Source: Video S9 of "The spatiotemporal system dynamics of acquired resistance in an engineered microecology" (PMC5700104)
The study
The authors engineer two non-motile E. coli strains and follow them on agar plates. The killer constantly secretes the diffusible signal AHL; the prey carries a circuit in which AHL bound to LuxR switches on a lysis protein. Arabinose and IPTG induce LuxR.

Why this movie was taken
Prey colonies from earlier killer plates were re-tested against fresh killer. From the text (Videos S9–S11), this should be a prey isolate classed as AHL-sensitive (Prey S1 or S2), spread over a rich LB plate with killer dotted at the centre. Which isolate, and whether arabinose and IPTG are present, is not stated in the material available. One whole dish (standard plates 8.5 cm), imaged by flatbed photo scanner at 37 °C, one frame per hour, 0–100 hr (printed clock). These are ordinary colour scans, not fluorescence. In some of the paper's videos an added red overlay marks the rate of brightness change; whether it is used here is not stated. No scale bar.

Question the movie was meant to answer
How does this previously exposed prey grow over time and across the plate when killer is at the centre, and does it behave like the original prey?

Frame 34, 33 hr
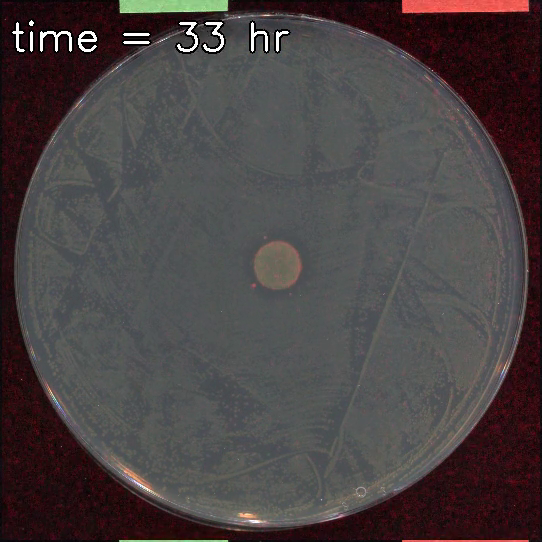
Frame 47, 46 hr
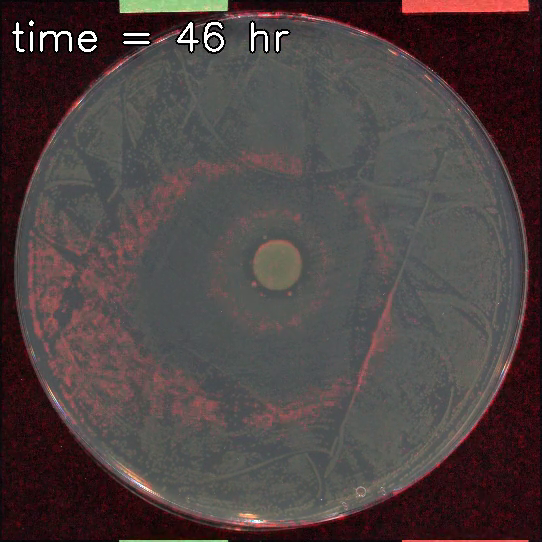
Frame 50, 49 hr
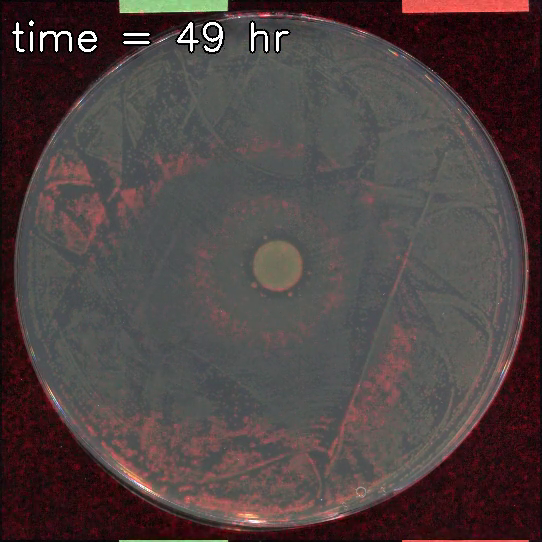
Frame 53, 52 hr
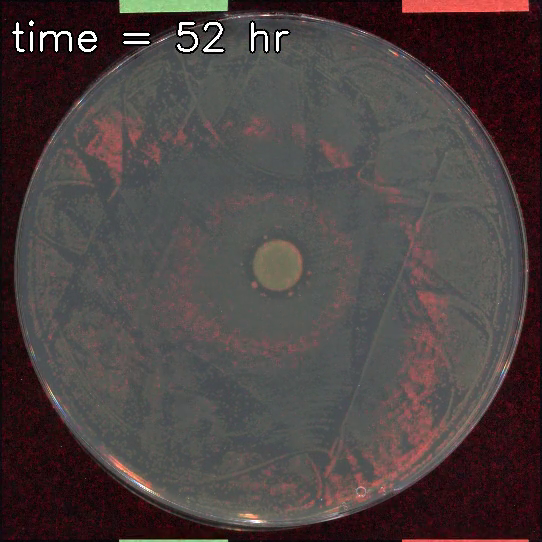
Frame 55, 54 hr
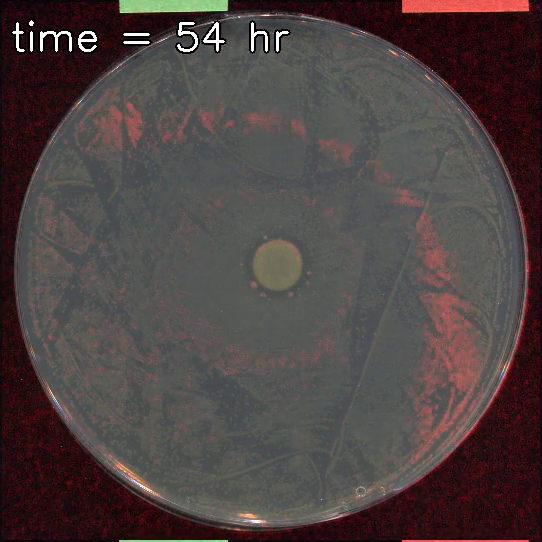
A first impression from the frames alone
The loss front is off-centre from the killer, while the gain ring behind it starts centred on the killer. Seen: at 40-42 hr the outer front lies roughly 20 mm from the killer on the left and below, but only about 11-13 mm above it (my estimates from an 8.5 cm dish). The inner ring, near 8 mm at the same time, is almost concentric with the killer. Notes: prey spread alone (Video S5) also develop an off-centre front, later. Known: a point source of AHL in uniform agar should give concentric contours. Inference: the two rings may have different organisers. The outer front may follow a prey-intrinsic programme (starvation, oxygen, pH or leaky lysis) that the killer only advances, while the inner ring may be set by the killer through AHL, nutrient or waste gradients. The delayed wave would then be weak evidence of AHL sensitivity, which changes how the plate is classed.

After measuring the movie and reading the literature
Bacterial death ring not centred on killer
On a plate of self-destructing bacteria with a killer colony in the middle, the ring of apparent dying spreads lopsidedly, a similar wave occurs without any killer, and the ring of regained brightness behind it starts centred but becomes just as lopsided as it grows.

Missing tests first: no AHL-null killer, LuxR-null prey or rotated dish is available, and the lysis-disrupted prey movies were not opened. The cause is therefore inferred.

The plate is PreyS1 with killer, without inducers. From about 37 h a ring of darkening moves outward, followed by a smaller ring of brightening. Both look red because the overlay shows absolute change; raw green separates them.

The reported geometry is real. The loss ring is centred 2.8 mm below-left of the killer at 39 h and 5.5 mm at 47 h; the gain ring starts 0.5-0.9 mm away. The killer lies 1.3 mm off the dish centre the opposite way, which explains part of the earliest offset only. Brightness-based lawn measures do not remove the tilt.

The interpretation divides. That prey can carry the wave without killer is seen in the one prey-alone movie: an off-centre wave at 1.2 mm/h, against 1.3-1.7 mm/h here, with extrapolated start near 58 h instead of about 30 h. S4, original prey with killer, shows loss beginning below at 40 h and closing above at 44-45 h. So the killer appears to advance something that prey already do, and the paper says much the same.

But the killer is more than a clock. Strong lopsidedness appears in 2 of 4 single-killer plates (main, S4). S16 is centred near its killer with a tilt under 1 h, and S15 is weak and inconsistent. In S12 loss begins midway between two killers, and its order follows distance to the farther one. I first read this as sideways relay; added killer signals could also do it, though summed fields fit poorly and the arcs differ by up to 7 h. It decides nothing.

The claim of a separate organiser for the inner ring is not supported on this plate. As it grows it shifts the same way, and at about 14 and 17 mm radius its offset is close to that of the loss ring (2.8 and 3.9 against 2.8 and 3.3 mm). Its early centring may simply reflect its small size. S4's first gain crescent lies on the side that lost first, but its fits are poor.

A wave alone is weak evidence of AHL sensitivity, since prey alone makes one and, per Table S1, sensitive PreyS2 did not; E-disrupted prey had none, which argues against plain starvation dimming.

Nearest known work is the source paper itself and PMC2912849, where a PluxI-E circuit lyses dense cultures without AHL, although glucose suppressed that. New here are only the measured offset and the convergence of the two rings.

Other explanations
1. KILLER-DRIVEN FRONT (AHL, nutrients or waste) distorted by plate heterogeneity, 30%. For: start about 25 h or more earlier than prey alone; S16 loss centre within about 1.6 mm of killer at R about 20-21 mm at 32-35 h, tilt only 0.6-0.9 h (p 0.03 and 0.16); S15 tilt 0.6-1.0 h, p 0.04, 0.32 and 0.001 at 18, 22 and 26 mm. S12 loss starts midway between killers (24.0/24.6 mm) and its order follows distance to the FARTHER killer (rho 0.81), as added signals could give. Against: wave without killer in S5; S4's strong wrap-around; brightness proxies do not explain main's tilt. S12 arcs at similar geometry differ by up to 7 h (outermost bins 32.5, 34.5, 36.5, 39.5 h), and simple summed fields order it poorly (rho 0.11 to -0.48), so neither view wins there.
2. TWO SEPARATE ORGANISERS (reader's full claim), 15%, can overlap with the best explanation. For: inner ring starts within 0.5-0.9 mm of killer. Against: it reaches the loss ring's offset by R 14-17 mm; first S4 gain crescent is on the lower side.
3. FIXED SCANNER OR INCUBATOR GRADIENT, 10%. For: main (about 128 deg) and S4 (105-121) share a side and S5 starts low. Against: S16 earliest at 193-211, S15 at 252-303 deg. Dishes not rotated.
4. STARVATION, pH OR OXYGEN DIMMING WITHOUT LYSIS, 10%. Against: Table S1 R1/R2 entries only.
5. CENTRING OR OVERLAY ARTEFACT, below 5% as the whole account.
Percentages overlap, as several can act together.

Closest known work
Nearest: PMC5700104 (source, opened): same wave, same killer-independent wave, same leakiness idea. Left as new: measured off-centre geometry, and the gain ring reaching the loss ring's offset at matched radius.
Nearest other: PMC2912849 (opened): PluxI-E circuit on a ColE1 plasmid lyses dense E. coli without luxR, luxI or AHL, attributed to density-dependent plasmid amplification, then regrowth. Same: PluxI-E module, density-linked lysis, recovery. Differs: mainly liquid culture with small agarose-pad colonies, no killer, no plate-scale front in the passages read; 1% glucose abolished oscillations and 0.2% glucose stopped the plasmid-yield rise, while these plates contain 0.2% glucose, which counts against simply transferring that mechanism.
PMC4305986 (lysis circuit): abstract only. Seven searches found no closer plate-scale case.

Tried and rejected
Withdrawn: my reading of S12 as tangential spread that a killer signal could not produce; adding two killers' signals can also put the first loss midway and order it by distance to the farther killer (rho 0.81). Summed-field models fitted poorly (0.11, -0.19, -0.48) and the arcs are unequal, so S12 decides nothing.
Local seeding: brightness proxies do not explain the tilt in main (R2 0.907 to 0.911); they are coarse, and pixels are spatially correlated. In S5 they do carry some arrival-time variance (R2 0.78 by position alone, 0.89 with density), so lawn state is not irrelevant. 
Main onset-by-angle at low threshold was too noisy (pre-wave minimum -1.7 against 1.2) and was replaced by a check. Permutation p values treat neighbouring sectors as independent and so are optimistic. Unstable raw-brightness gain fits (S4 gain at 50-52 h gave only 0.8-0.9 mm offset) are not used as support. First S15 killer position was wrong; refitted. Main loss fits after 47 h dropped because the front breaks up. S6-S8, S10, S13, S14 could not be opened (limit of five), so absence of a wave in R1, R2 and S2 is the paper's word.

